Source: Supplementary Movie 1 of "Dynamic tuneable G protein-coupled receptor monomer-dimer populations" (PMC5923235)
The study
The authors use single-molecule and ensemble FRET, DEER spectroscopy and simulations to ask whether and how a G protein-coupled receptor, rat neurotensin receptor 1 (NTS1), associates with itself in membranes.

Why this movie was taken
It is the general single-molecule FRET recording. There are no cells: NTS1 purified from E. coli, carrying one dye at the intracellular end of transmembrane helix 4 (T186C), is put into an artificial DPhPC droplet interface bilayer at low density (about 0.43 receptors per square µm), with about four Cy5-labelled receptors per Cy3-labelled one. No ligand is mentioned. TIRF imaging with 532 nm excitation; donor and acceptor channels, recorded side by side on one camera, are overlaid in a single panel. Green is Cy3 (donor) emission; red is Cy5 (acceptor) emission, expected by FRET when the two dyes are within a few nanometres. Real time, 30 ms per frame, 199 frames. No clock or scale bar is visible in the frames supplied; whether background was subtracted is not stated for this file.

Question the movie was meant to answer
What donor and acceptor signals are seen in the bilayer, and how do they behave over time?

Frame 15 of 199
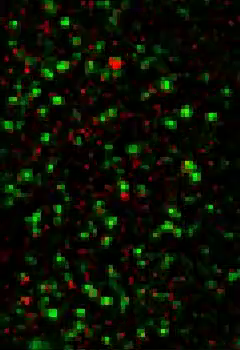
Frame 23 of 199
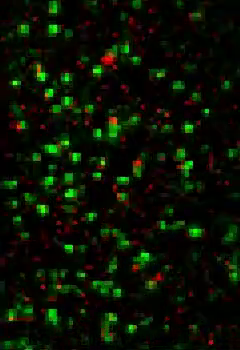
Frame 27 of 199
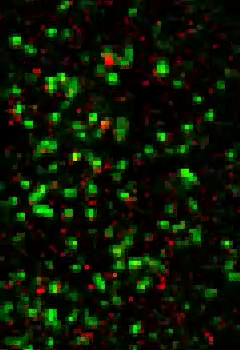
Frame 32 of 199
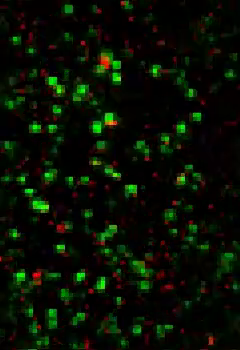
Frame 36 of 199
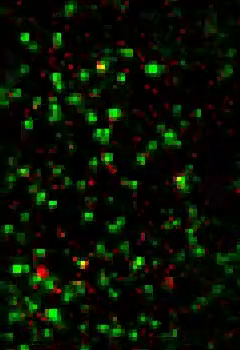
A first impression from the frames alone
The right-of-centre and near-centre assemblies may be one acceptor-bearing complex lasting most of the recording. Seen: the notes treat two assemblies, one ending near frame 153 and one starting near 156-159. On the sheets their positions form one gradual path. Mixed emission lies right of centre at 12-57, slightly further in at 68-104, further in at 125-138, further again at 142-148, and close to the centre at 159-199, with no large jump at the supposed hand-over. The fixed lower-right emitter does not shift over frames 34-80, so stage drift is unlikely. Inference: one mobile complex could stay associated for over 5 s while its transfer varies, so many apparent losses and gains would be changes within one complex. Its net travel is of the order expected from steps of about half a spot width per frame, so it need not be trapped. Weak links are frames 17-32, 109-124 and 149-158, where Cy3 neighbours are close.

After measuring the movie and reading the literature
One receptor pair throughout: not proven
Red (paired-receptor) signals right of centre and near the centre can be strung into one wandering path lasting most of this six-second film, but scrambled data give equally good full-length paths in 3 of 25 trials and a second red-tinted spot is equally close at the hand-over, so a single lasting receptor pair is not proven.

Two receptors, one carrying Cy3 and one Cy5, give red light only while nearly touching. The first reader proposed that the red-bearing spots right of centre and later near the centre are one such pair, followed for over five seconds.

The decisive control goes against the full claim. When short red tracks were scattered by 8-14 pixels and the best path sought again, 3 of 25 scrambles gave a path as good over frames 12-199, and 15 of 30 over 12-111; only 131-199 stood out, 0 of 30. The early half of the path is what a crowded field yields by chance.

The route itself exists. With fixed ends, an optimal path has red above 4 SD in 89% of frames and no large jump. Green lies on it in 82% of frames, against 16% with channels misaligned, so these are truly mixed spots. A linker given no endpoints finds f8-85 and f121-199, the second crossing the supposed hand-over. A static donor excludes drift.

At the hand-over, both colours are dim at 154-155 and red reappears at (29,42) in 156. A second red-tinted spot lies on the other side at 150-155. From 153 both are three pixels away; scores are 21.9 against 21.0 in red and 24.8 against 25.7 in red plus green. The reader's own refutation test is met in part, although the second spot's red may be bleed or noise on bright donors. At 115-119 the path has almost no green and little red.

Changing transfer within one complex is not supported in general: red and green correlate positively in 11 of 11 windows, though peak picking contributes. Cause of the dips is untested.

The source paper gives a calculated half-life of 1.2 s, traces to about 2.4 s, and acceptor-track survival near 1-2% by 1.5 s. Its koff alone would leave about 4% of pairs at 5.6 s (my arithmetic), so such a pair is possible but rare, before bleaching. Other receptors' dimers last about 0.1-0.7 s.

One by-product: 52 of 178 red track ends are followed nearby by a fresh start 4-12 frames later, against 10.5 by chance. Fig. 3a counts new acceptor tracks as dimer formation, so raw data might be checked for reappearances; one compressed movie and my detector cannot show that it matters.

Verdict: a gradual route is partly confirmed, the late stretch is solid, and one pair for the whole recording is about 15% likely.

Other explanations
1. Several complexes in turn, strung together by crowding. For: 15 of 30 scrambles match the early path, 3 of 25 the whole; both colours dark at 115-119. Against: few fresh strict tracks nearby (0-0.026 expected per gap; that ignores existing neighbours and rests on 0-5 starts). Probability 0.6 for at least one break somewhere before 121.

2. Left-hand red-bearing spot (150-155) becomes the near-centre spot. For: scores equal within 1 unit, ahead in the joint score. Against: red also further left at 157 and 160, and the joint two-spot assignment is 27.0 vs 22.2 for the alternative (sums). Its red may be noise or bleed on bright donors: median bleed about 6.5% of green, top 2% of bright donors reach R 77. Probability 0.25.

3. New dimer near centre at 156-159. For: two donors close by at 157-161. Against: 0.017 fresh starts expected; red is seen at 156 first. Probability 0.2.

4. Same two receptors part and rebind: indistinguishable here.

5. Drift or fixed emitter: excluded (static donor).

6. Chance colour overlap: excluded for the path as a whole (misaligned channels).

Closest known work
PMC5923235 (opened; source) is nearest: same receptor and assay, dimers with fluctuating FRET to about 2.4 s. Left as new: only the suggestion of a longer chain and the restart excess in one movie. PMC5913388 (opened): dopamine D2 dimers in living cells, 68 ms by colocalisation, quoting about 0.1-0.7 s for other GPCRs, with bleaching correction; different receptor and method. Abstract openings only: PMC12824565 (smFRET tracking of MET dimers in cells), PMC10466402 (several particles entering the region in live-cell smFRET), PMC10356854 (DNA-PAINT tracking to lengthen observation of dimers).

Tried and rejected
Full-length path against random anchors: 607 vs null 95th percentile 583, maximum 602, not trusted because null paths could use the real lineage; the scrambled control replaced it and was less favourable (3 of 25 as good). Template search for Movies 2, 3, 5 in Movie 1: no convincing match, best 0.59. Strict-linker restarts, 66 of 133, overstate the effect because short gaps count; repeated with the 2-frame gap closed and lags of 4-12 frames, with immobile tracks removed. Anti-correlated FRET change: tested, correlation positive in 11 of 11 windows.

